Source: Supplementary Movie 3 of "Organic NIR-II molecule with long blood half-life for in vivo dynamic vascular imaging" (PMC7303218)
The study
The authors made a small organic dye, LZ-1105, that absorbs and emits beyond 1000 nm (NIR-II), and use it to film blood vessels through intact skin in anaesthetised mice.

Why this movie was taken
It belongs to a series on hindlimb ischemia. In a shaved female ICR mouse, the femoral artery and vein of one (left) hindlimb were closed with a hemostatic clip, here for 8 h; other movies use 1, 4 and 12 h. LZ-1105 (5 mg/kg) was injected intravenously, the clip was removed, and the limb was filmed for about 30 min. Brightness is dye fluorescence (1064 nm excitation, 1400 nm long-pass filter), marking vessels that contain dye-carrying blood. Single view; 300 ms exposure, 1.52 frames per second. The printed clock runs from 0 to 1855.26 s; its zero is probably clip removal, but this is not stated. "×100" is presumably the playback speed. No scale bar is visible in the frames seen.

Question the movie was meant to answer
After an 8 h clip is removed, does dye signal appear in the hindlimb vessels, and if so where, when and how fast?

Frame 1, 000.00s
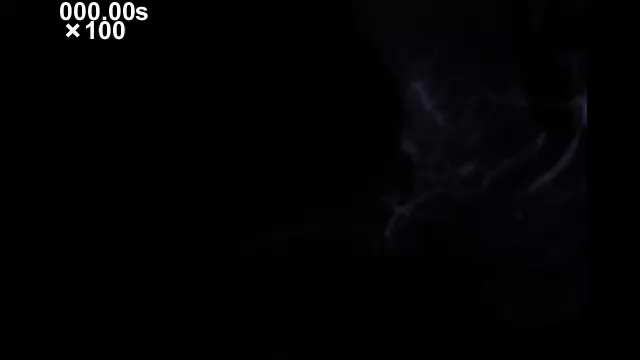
The mouse hindlimb receives most of its blood through the femoral artery, which branches to thigh muscle and skin and continues toward the lower leg and foot; the femoral vein beside it returns blood to the trunk. Smaller collateral arteries in the thigh can bypass a blocked femoral trunk, though usually with far less flow. Eight hours of clipping both vessels starves muscle and endothelium of oxygen. In other ischemia work, endothelial cells then swell, leukocytes and platelets plug capillaries, and stagnant blood may clot, so unclipping need not restore flow. Injected LZ-1105 travels in plasma and tests this: a vessel lights up only if dye-carrying blood gets into it.

At clock zero the limb is almost unperfused by this measure. Even the brightest vessels are barely detectable without brightening. Dye has reached a few short vessel segments and a hazy fine network in what is probably the upper thigh and groin, plus a curved vessel nearer the trunk. Beyond a small branching vessel, the presumed lower leg holds only a very faint line, so little dye has entered it. The proximal signal could come from collaterals or early reflow; one frame cannot separate these, or distinguish artery from vein.

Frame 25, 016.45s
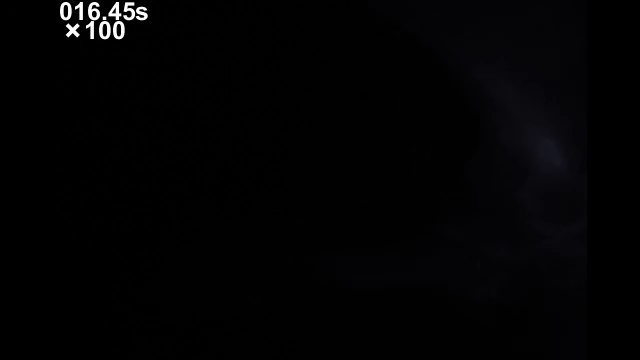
Over the first 10 s, dye-carrying blood enters more of the upper thigh and nearby trunk, so some route around or through the clipped segment is open. While the limb barely moves, the curved vessel near the trunk brightens and its lit length extends away from its trunk end, finer branches appear beside it, and the hazy thigh network resolves into linked small vessels. The faint line in the presumed lower leg also strengthens, which probably means a little dye is reaching it, though scattered light could add to this. Filling is gradual and uneven: the short proximal thigh segment does not brighten along with the curved vessel. That fits collateral supply or weak reflow, and cannot separate them.

The limb has begun to shift by 13 s, so the further gain seen then could be partly pose. At 16 s it blurs and every vessel is lost together, so this is movement or handling, not collapse of flow. If the clip was handled then, clock zero might precede its removal, but the frames do not show this.

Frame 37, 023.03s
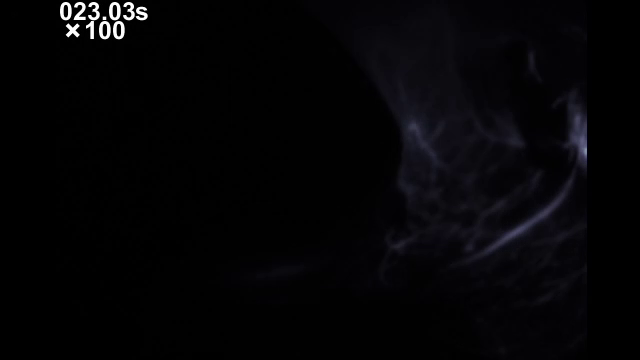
Dye-carrying blood still occupies the upper thigh and groin vessels once the limb settles, which supports reading the blackout at 16 s as movement rather than lost flow. By 19.7 s the curved vessel is strongly lit and joins a very bright source at the trunk edge. The linked thigh network and the small branching vessel beyond it have also returned. The proximal vessels now show without brightening, unlike at clock zero, so more dye has probably arrived, although repositioning could contribute.

From 19.7 to 23.0 s the pattern barely changes beyond a small shift of the limb. The curved vessel's lit end does not clearly advance, and the presumed lower leg keeps only its faint line, so no surge of dye into the distal limb follows the movement. Some thigh vessels stop at a dark strip in the groin, which could be the wound, the clip or another opaque cover. Their apparent ends therefore need not be sites of blockage, and collateral supply and weak reflow both remain possible.

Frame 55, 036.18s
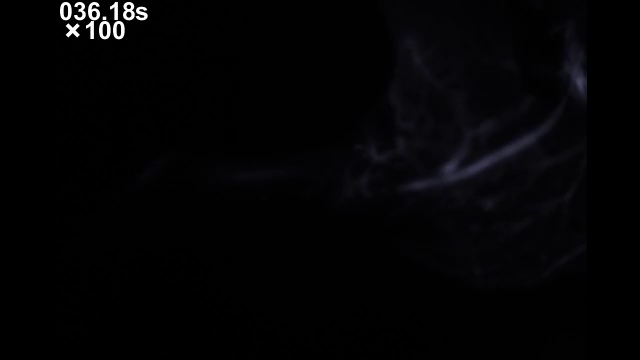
Dye-carrying blood is still confined mainly to the thigh and groin. A second blackout of detail near 26 s again accompanies movement, and the vessels return once the limb rests in a new pose. The curved vessel now reaches further toward the knee, and a thigh branch that earlier appeared to stop beside it meets it at a bright junction. Dye may have filled this stretch, but the turned limb could equally have exposed it. If the two are truly connected, this branch could be a bypass feeding the main vessel or a vein draining into it; flow direction is not visible.

Beyond the faint lower-leg line, a second faint segment appears, probably near the ankle or foot. A little dye may therefore have got that far, though the new pose could also reveal it. From 33 to 36 s neither the curved vessel's end nor the distal signal clearly advances. Dimmer groin and thigh vessels need not mean less blood, since pose changes illumination and depth.

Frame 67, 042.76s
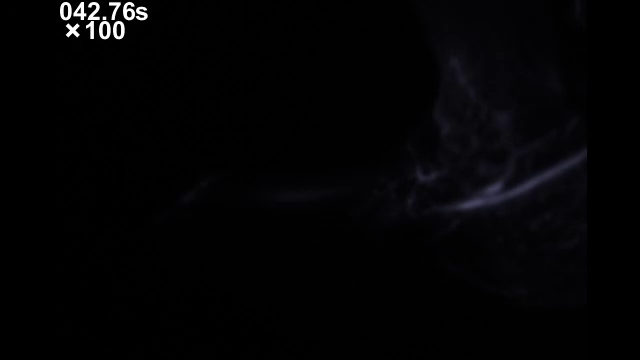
Dye-carrying blood stays concentrated in the thigh while the animal shifts again. The curved vessel remains filled throughout, and the trunk source has moved almost out of view rather than emptied. The vessel's tapered distal end now lies closer to the small branching vessels near the knee. It may have filled a little further, but the changing pose could bring them together.

The thigh branch now runs beside the curved vessel before merging with it, instead of meeting it abruptly. The junction I described at 36 s could therefore be an oblique connection or simply two vessels overlapping. The brightest spot near it shifts back and forth with each pose, so it is probably not a travelling bolus of dye.

The presumed ankle or foot segment moves with the limb and looks longer and sharper, which supports a structure there, perhaps a vessel containing some dye. The lower-leg line does not strengthen, so 8 h of ischemia has still not been followed by a visible surge of distal reperfusion.

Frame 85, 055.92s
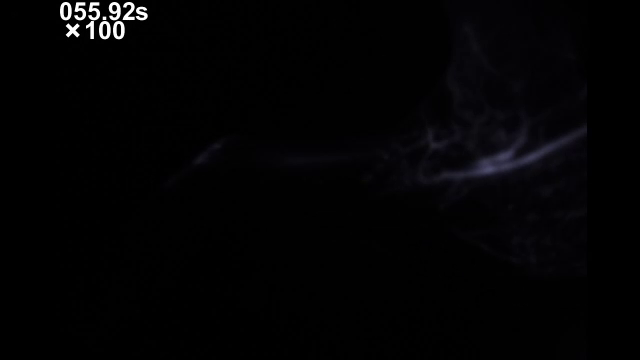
Dye-carrying blood now appears to run through the curved thigh vessel into the small branching vessels near the knee. Once the limb settles at 52.6 s, the vessel's tapered end continues as a thin line that bends up into that cluster, where only a faint link showed at 42.8 s. Dye may have filled this link, making it a possible route past the thigh, but the movement at 46 to 49 s could also have exposed it. The thigh branch keeps meeting the curved vessel through these pose changes, which favours a real junction over chance overlap.

The presumed ankle or foot segment is brighter and longer, although the thigh network is dimmer. Some dye has therefore probably reached it, unless it simply tilted into better view. The lower-leg line stays faint and blurred, perhaps because the vessel supplying the foot lies deeper there. From 52.6 to 55.9 s, with the limb nearly still, no filling front advances, so any distal reperfusion is slow.

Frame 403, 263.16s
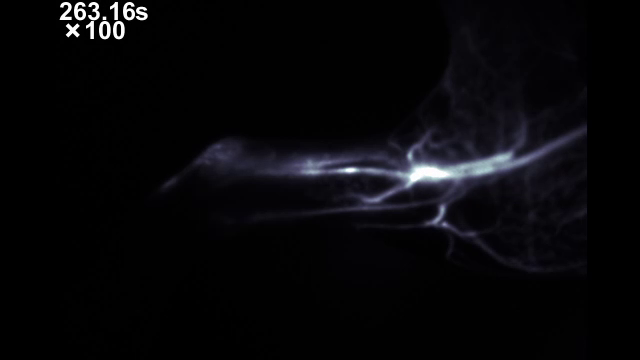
Dye-carrying blood now reaches the lower leg, so 8 h of clipping has delayed reperfusion but not abolished it. With the limb nearly still after 89 s, this is filling rather than exposure. The thigh vessels and a thin line along the opposite border of the lower leg brighten first; a fork at the knee is lit by 125 s. A vessel beyond it is a thin trace at about 151 s and clear by 171 s, then brightens and lengthens from the knee toward the ankle, where haze suggests dye in small vessels or leakage. This takes minutes, whereas in the same study's limb clipped for only 1 h dye runs from thigh to foot within about 20 s, so inflow is probably weak, through collaterals or a partly reopened trunk.

The segment at the heel edge brightened before that calf vessel, so it probably has a deeper supply, and the late vessel could be a vein draining it, although filling away from the knee fits an artery better. Correcting my earlier reading, the thigh branch seems to meet a broad vessel beside the curved one. That broad vessel ends bluntly near the groin and is brightest at the knee, which might mean a vein with obstructed outflow, although an opaque cover or shallow depth could look similar.

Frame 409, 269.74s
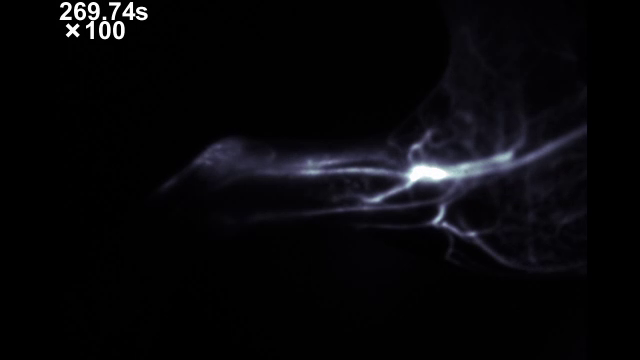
Perfusion of the limb probably changes little over these 6.6 s. The vessel pattern is almost identical until 266.5 s. By 269.7 s, several widely separated vessels have changed outline together, which fits a slight turn of the limb or skin better than new inflow. The small branch above the knee now looks like a narrow loop, and the branching vessels behind the knee look sharper.

The calf vessel loses its bright bead but stays continuously lit on both sides, so flow there has not visibly stopped. No bright segment appears further along it, which argues against a travelling dye bolus. A shallow bend or vessel overlap that tilted away is more likely.

Dye persists around the ankle, but no filling front advances toward the foot, consistent with the slow inflow already seen. The broad thigh vessel keeps its blunt groin end and bright knee end. That is compatible with obstructed venous outflow, but so small a change in pose cannot exclude an opaque cover.

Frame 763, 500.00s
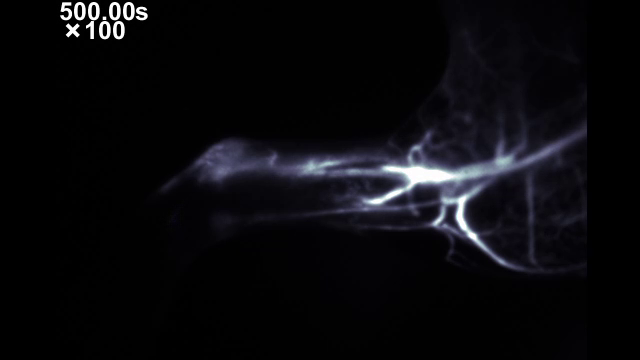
Blood returning from the 8 h ischemic limb probably gains a second way out, by a collateral vein, while the foot is reached only briefly. With the limb nearly still, a curved vessel behind the knee is faint by about 276 s, then brightens strongly by about 424 s together with the vessel it joins along the back of the thigh. By 500 s dye also links its upper end to the small neighbouring branch and toward the broad thigh vessel. Its late appearance, width and brightness favour a vein, but flow direction is unseen, so an arterial collateral remains possible. The broad vessel's blunt groin end now meets a lit upright branch, which suggests blood diverting around an obstruction and weakens the opaque-cover explanation.

Dye also makes a first, short-lived entry into the foot. From about 279 s it traces a line from the lower calf past the ankle into a foot vessel, which is brightest at about 350 s near the ankle and 390 s further on. The ankle end then empties first, and the far end is nearly dark by about 450 s. Because the ankle holds its position and the vessel clears in sequence, a tilt is unlikely. Its supply probably narrowed near the ankle while the remaining dye drained or was diluted. Meanwhile the bright knee segment lengthens toward the calf and the ankle haze strengthens, from small-vessel filling or leakage.

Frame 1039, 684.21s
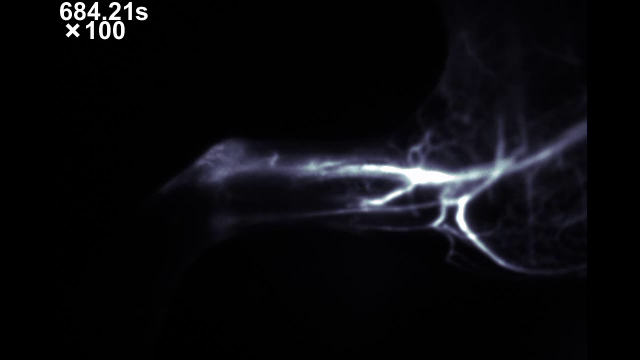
Blood in the 8 h ischemic limb probably gains a stronger bypass across the groin. Within the first 33 s, dye brightens an oblique vessel from the upper end of the presumed collateral vein behind the thigh to the upright groin branch, and the route then stays lit. My earlier claim that the upright branch meets the broad vessel's blunt end now looks uncertain: it may cross that end on its way to the collateral, so this is weaker evidence for diversion around an obstruction.

Below the knee, filling is slower. The bright knee segment lengthens gradually down the calf through 684 s with the limb nearly still. This could be arterial inflow advancing, or a calf vein receiving more dye as its tissue reperfuses.

Meanwhile a straight thigh vessel and a short branch below the knee fade, perhaps because flow is redistributed or dye-poor blood enters, though small tilts are possible. The ankle haze does not grow and no lasting foot vessel appears, so distal recovery remains incomplete.

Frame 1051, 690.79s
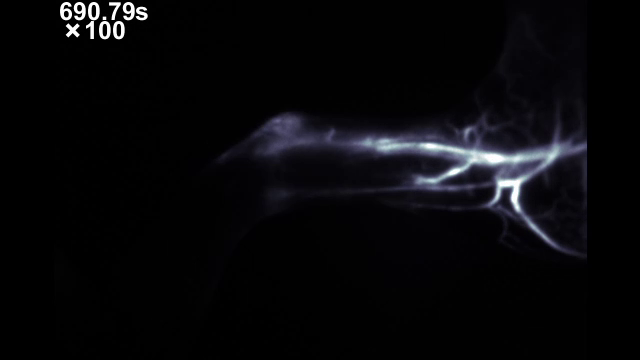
Blood supply to the 8 h ischemic limb probably does not change over these 6.6 s. By 687.5 s the whole animal has moved and turned slightly, and thigh, knee and calf vessels dim together while keeping their connections. A real fall in inflow would be unlikely to reach arteries, veins and small vessels this abruptly and alongside movement, so a change in pose or illumination is the likelier cause.

The short link between the presumed collateral vein behind the thigh and its small neighbouring branch becomes brighter while most vessels dim. It might be carrying more dye, which would strengthen the bypass, but it appears with the turn and could simply have tilted into clearer view. The oblique route to the upright groin branch remains lit.

The bright calf segment now resolves into parallel strands toward the ankle, perhaps paired vessels, but does not lengthen. The ankle haze persists and no foot vessel lights, so distal reperfusion remains incomplete.

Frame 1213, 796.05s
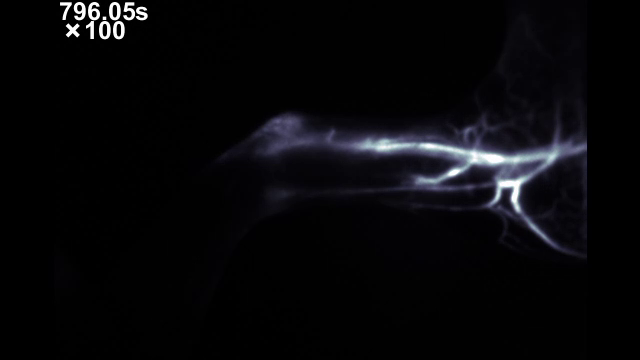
Perfusion of the 8 h ischemic limb changes little apart from the calf. Over 105 s, with the limb still, the thigh, groin and presumed collateral vessels keep the same connections. The moderately bright ones, including the upright groin branch, hold almost the same brightness, so dye in these vessels has probably come close to balance with the circulating plasma. The brightest knee and collateral stretches are at the display's ceiling and could still be gaining or losing dye unseen. Steady brightness also cannot show how fast blood moves, and a sluggish vessel that has already filled would look the same.

The slow exception is the calf, where the distal end of the bright segment strengthens and extends slightly toward the ankle. This continues the earlier gradual filling without any sudden opening of a vessel.

The short link to the presumed collateral vein stays bright. Its abrupt brightening during the turn therefore was more likely exposure than new filling, though it does hold dye and could serve as a bypass. The ankle haze barely changes and no distinct foot vessel appears, so distal reperfusion remains limited.

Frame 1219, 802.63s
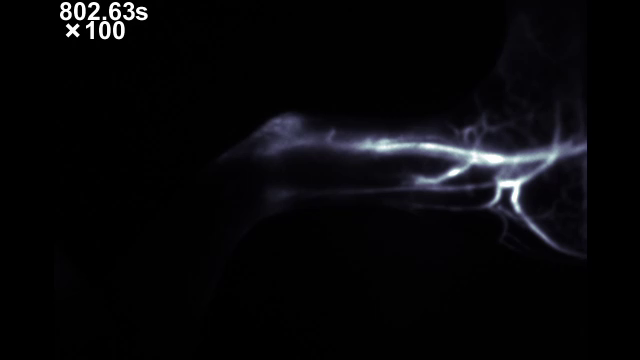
The vessels of the 8 h ischemic limb show no visible change in filling over these 6.6 s, so the near-plateau of dye continues. With the limb still, the groin, thigh and presumed collateral vessels keep their connections and almost the same brightness, and the short link to the presumed collateral vein stays lit. Dye therefore persists along this possible bypass, although steady brightness shows neither the direction nor the speed of flow.

The calf vessel does not extend measurably toward the ankle. That does not mean its filling has stopped, because the earlier advance was slow enough to be undetectable in so short a time. The ankle haze also holds steady and no distinct foot vessel lights up, so nothing here suggests a blocked distal vessel suddenly reopening, and reperfusion beyond the ankle remains limited by this measure.

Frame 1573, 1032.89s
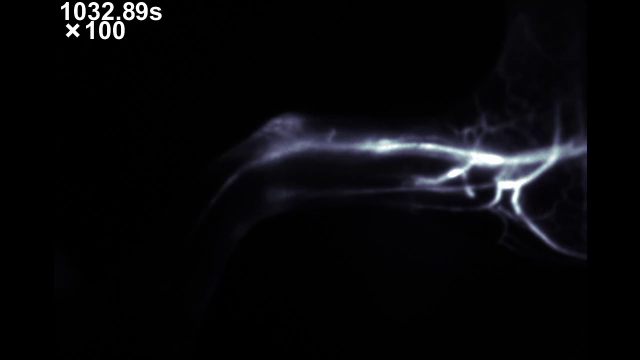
Dye-carrying blood again gets past the ankle, so the plateau I described held only for the proximal limb, and the foot was still recovering about 17 min into the recording. With the limb still, the calf vessel strengthens toward the ankle from about 918 s. A slender vessel continuing into the foot is barely detectable at 997 s but distinct by 1033 s. It follows the course that held dye briefly between about 279 and 450 s, so this is probably the same vessel refilling. Proximal-to-distal filling favours arterial inflow, perhaps as a narrowed or plugged segment reopens. A foot vein receiving dye through its reperfused tissue could also light up late, and flow direction is unseen.

Two other paths change at almost the same time. Behind the knee, a short side branch appears faintly from about 925 s and is lit along its length by 957 s. Its neighbours keep their positions, so this is probably new filling; its blunt end could be a blockage or a dive into muscle. The oblique groin route brightens by about 60% between 907 and 967 s, then partly eases back. This shared onset suggests a common shift in inflow or vessel tone, though neither is visible directly. The ankle haze does not spread, which gives no sign of growing leakage.

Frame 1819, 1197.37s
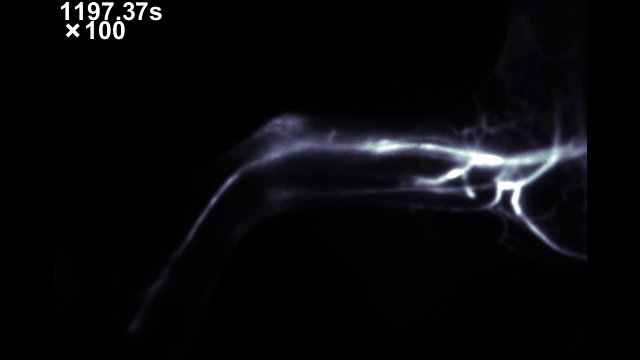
Blood is now reperfusing the foot of the 8 h ischemic limb along most of its visible length, through one slowly filling vessel. With the limb still, dye first brightens this vessel just past the ankle, then advances toward the toes. The proximal stretch is well lit by 1089 s and rises little after about 1141 s, while the distal stretch is only a faint smear at 1115 s and sharpens by 1197 s, with a hint of a small branch.

This order favours an artery and weakens my foot-vein alternative, since a vein draining the foot should usually light from the toes back, although tributaries joining near the ankle could mimic it. An advance lasting about two minutes is far slower than normal arterial flow. Probably weak inflow is displacing or mixing with stagnant, dye-free blood, or a constricted artery is relaxing. The thigh, groin and calf hardly change, so a local fall in distal resistance is more likely than a surge from upstream. The surrounding foot stays dark, so capillary reperfusion is not shown.

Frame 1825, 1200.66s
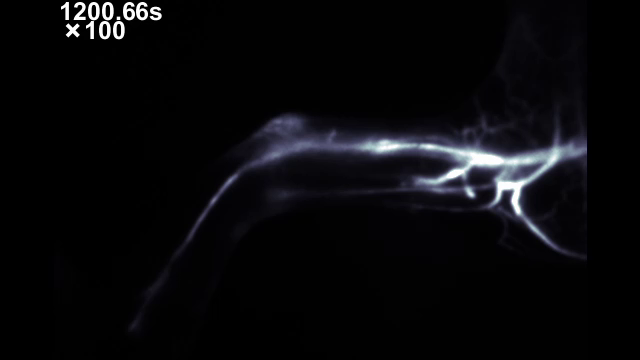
Dye filling in the 8 h ischemic limb does not visibly change over these 3.3 s. With the limb still, the groin, thigh and calf vessels keep the same connections. The presumed collateral vein and its curved continuation toward the trunk look at most marginally brighter, too small a difference to count as increased flow.

The foot vessel stays lit along the stretch that filled over the previous minutes, so its reperfusion persists at least briefly and shows no sign of closing again. Its dye does not measurably advance toward the toes. That does not mean flow has stopped, because the earlier advance took about two minutes and would hardly show in so short a time, and a vessel already filled with dye looks steady whether blood moves quickly or slowly. The tissue around it remains dark, so capillary recovery in the foot is still not shown.

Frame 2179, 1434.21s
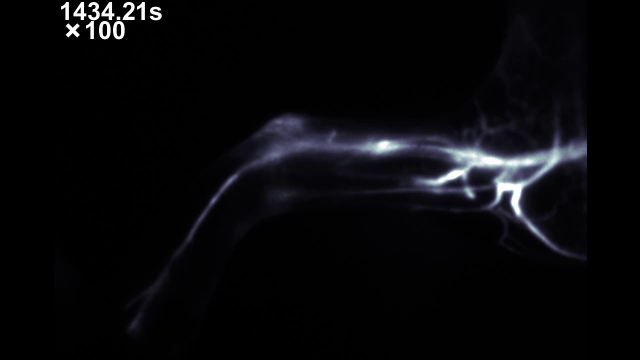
Reperfusion of the 8 h ischemic foot now extends into a side branch, so more of the distal bed is receiving dye-carrying blood. With the limb still, the branch is faint by about 1240 s, becomes a distinct fork near the visible end of the foot by about 1316 s and then holds steady, while its parent vessel stays lit. It may be an arterial branch reopening or a tributary vein filling late; flow direction remains unseen. The surrounding foot is still dark.

Near the knee, dye is lost instead. The upper calf vessel narrows and dims by about half, mostly after about 1316 s, exposing thin parallel strands, and the adjoining bright knee segment shrinks. The bead further down the calf stays bright, so dye there may be held in place or supplied by another route. The short links toward the presumed collateral vein do not clearly brighten, so the lost dye shows no visible rerouting through them. Constriction, local clotting or inflow of dye-poor blood could cause the dimming. Because the foot vessel hardly fades, this dimming vessel is probably not its only supply.

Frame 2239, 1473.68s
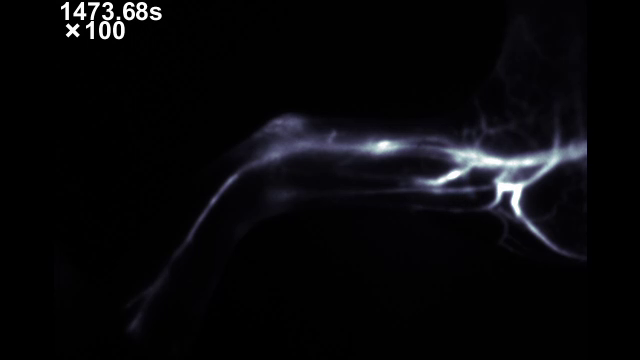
A small vessel behind the knee loses its dye-carrying blood, so reperfusion after 8 h of ischemia is not a one-way opening of vessels. The blunt-ended side branch, probably the one that filled between 918 and 957 s, is already dimming by about 1440 s and narrows quickly. It is only a faint trace by 1460 s, with the stub at its parent lasting longest, and is essentially gone by 1474 s. The limb is still and most neighbouring vessels keep their brightness, so neither tilt nor a general fall in dye explains this. The upper calf vessel is the exception: it goes on fading, so both losses may share a cause.

The branch probably constricted or, if a vein, collapsed as its pressure fell. Inflow of dye-poor blood from poorly perfused tissue could also clear it. A clot alone is less likely, since it would tend to trap dye. The second path I described at 1033 s was therefore temporary. The foot vessel and its fork stay lit, so distal supply does not visibly depend on this branch.

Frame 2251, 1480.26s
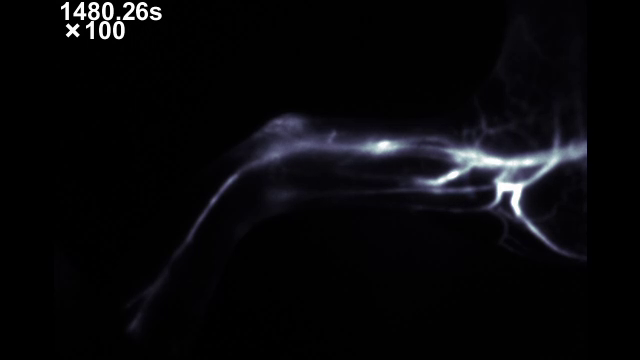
Dye distribution in the 8 h ischemic limb does not visibly change over these 6.6 s. The side branch behind the knee that lost its dye by 1474 s does not refill, leaving at most a tiny stub beside its parent vessel, so its clearance was not a momentary flicker. That fits sustained constriction, collapse or washout, but so short a wait cannot rule out later reopening.

The limb is still, and the neighbouring thigh, groin and presumed collateral vessels keep their connections and brightness. Losing this branch has therefore produced no visible rerouting of dye so far, although flow could shift between vessels already full of dye without changing their brightness. The foot vessel and its fork also stay lit, so distal reperfusion persists, but the dye neither advances further nor spreads into the dark tissue around them.

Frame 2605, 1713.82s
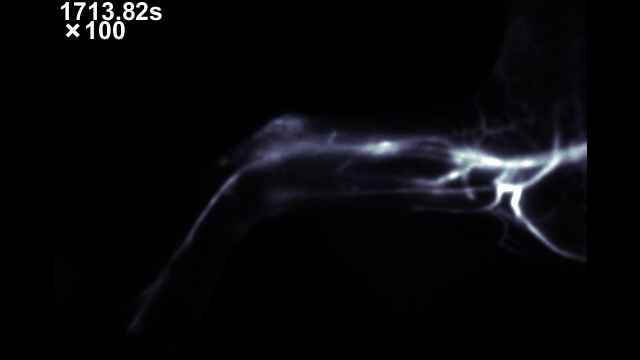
A small vessel behind the knee takes in dye-carrying blood again, so its emptying by 1474 s was reversible. The limb is still. The adjoining oblique vessel below the knee narrows and dims by 1520 s, the side branch reappears faintly by about 1559 s, and it is distinct by 1595 s and stays lit, though only at about half its former brightness. The oblique vessel partly rebrightens but remains thinner. Reopening along the same course argues against permanent plugging and fits changing smooth-muscle tone, or a vein collapsing and refilling as pressure shifts. Alternating inflow of dye-rich and dye-poor blood could look the same.

A short oblique vessel in the calf also appears by 1595 s, and small spots emerge near the ankle later. These may be newly filled small vessels, but the spots could also be local leakage. The foot vessel stays lit but loses brightness increasingly toward the toes, by roughly a third at its far end, and its side fork dims by about half, perhaps from constriction or falling dye concentration. Distal recovery therefore persists but weakens at its furthest reach, while groin routes stay essentially steady.

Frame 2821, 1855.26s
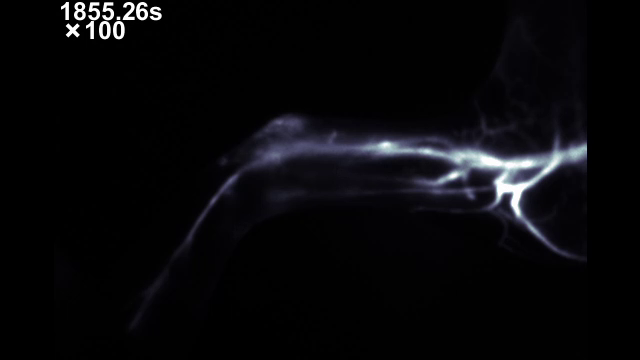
Dye-rich blood refills the upper calf vessel just beyond the knee, so the dimming I described at 1434 s was at least partly reversible and a lasting clot there is now less likely. Little changes until about 1809 s. A narrow bright stretch then extends from the knee end of the broad thigh vessel by 1832 s and reaches the calf's bright bead by 1855 s, with the limb still. Filling from knee to calf favours arterial inflow as a constricted segment relaxes. If this is a vein, it could mean backflow or simply reopening, since flow direction is unseen.

The short oblique calf vessel that appeared by 1595 s fades away, another sign of unstable small-vessel filling. The side branch behind the knee stays lit.

The foot vessel also remains lit, but its fork is fainter and the surrounding tissue dark. By the end of the recording, reflow after 8 h of clipping is therefore real but slow, uneven and still shifting, and capillary recovery in the foot is not shown.

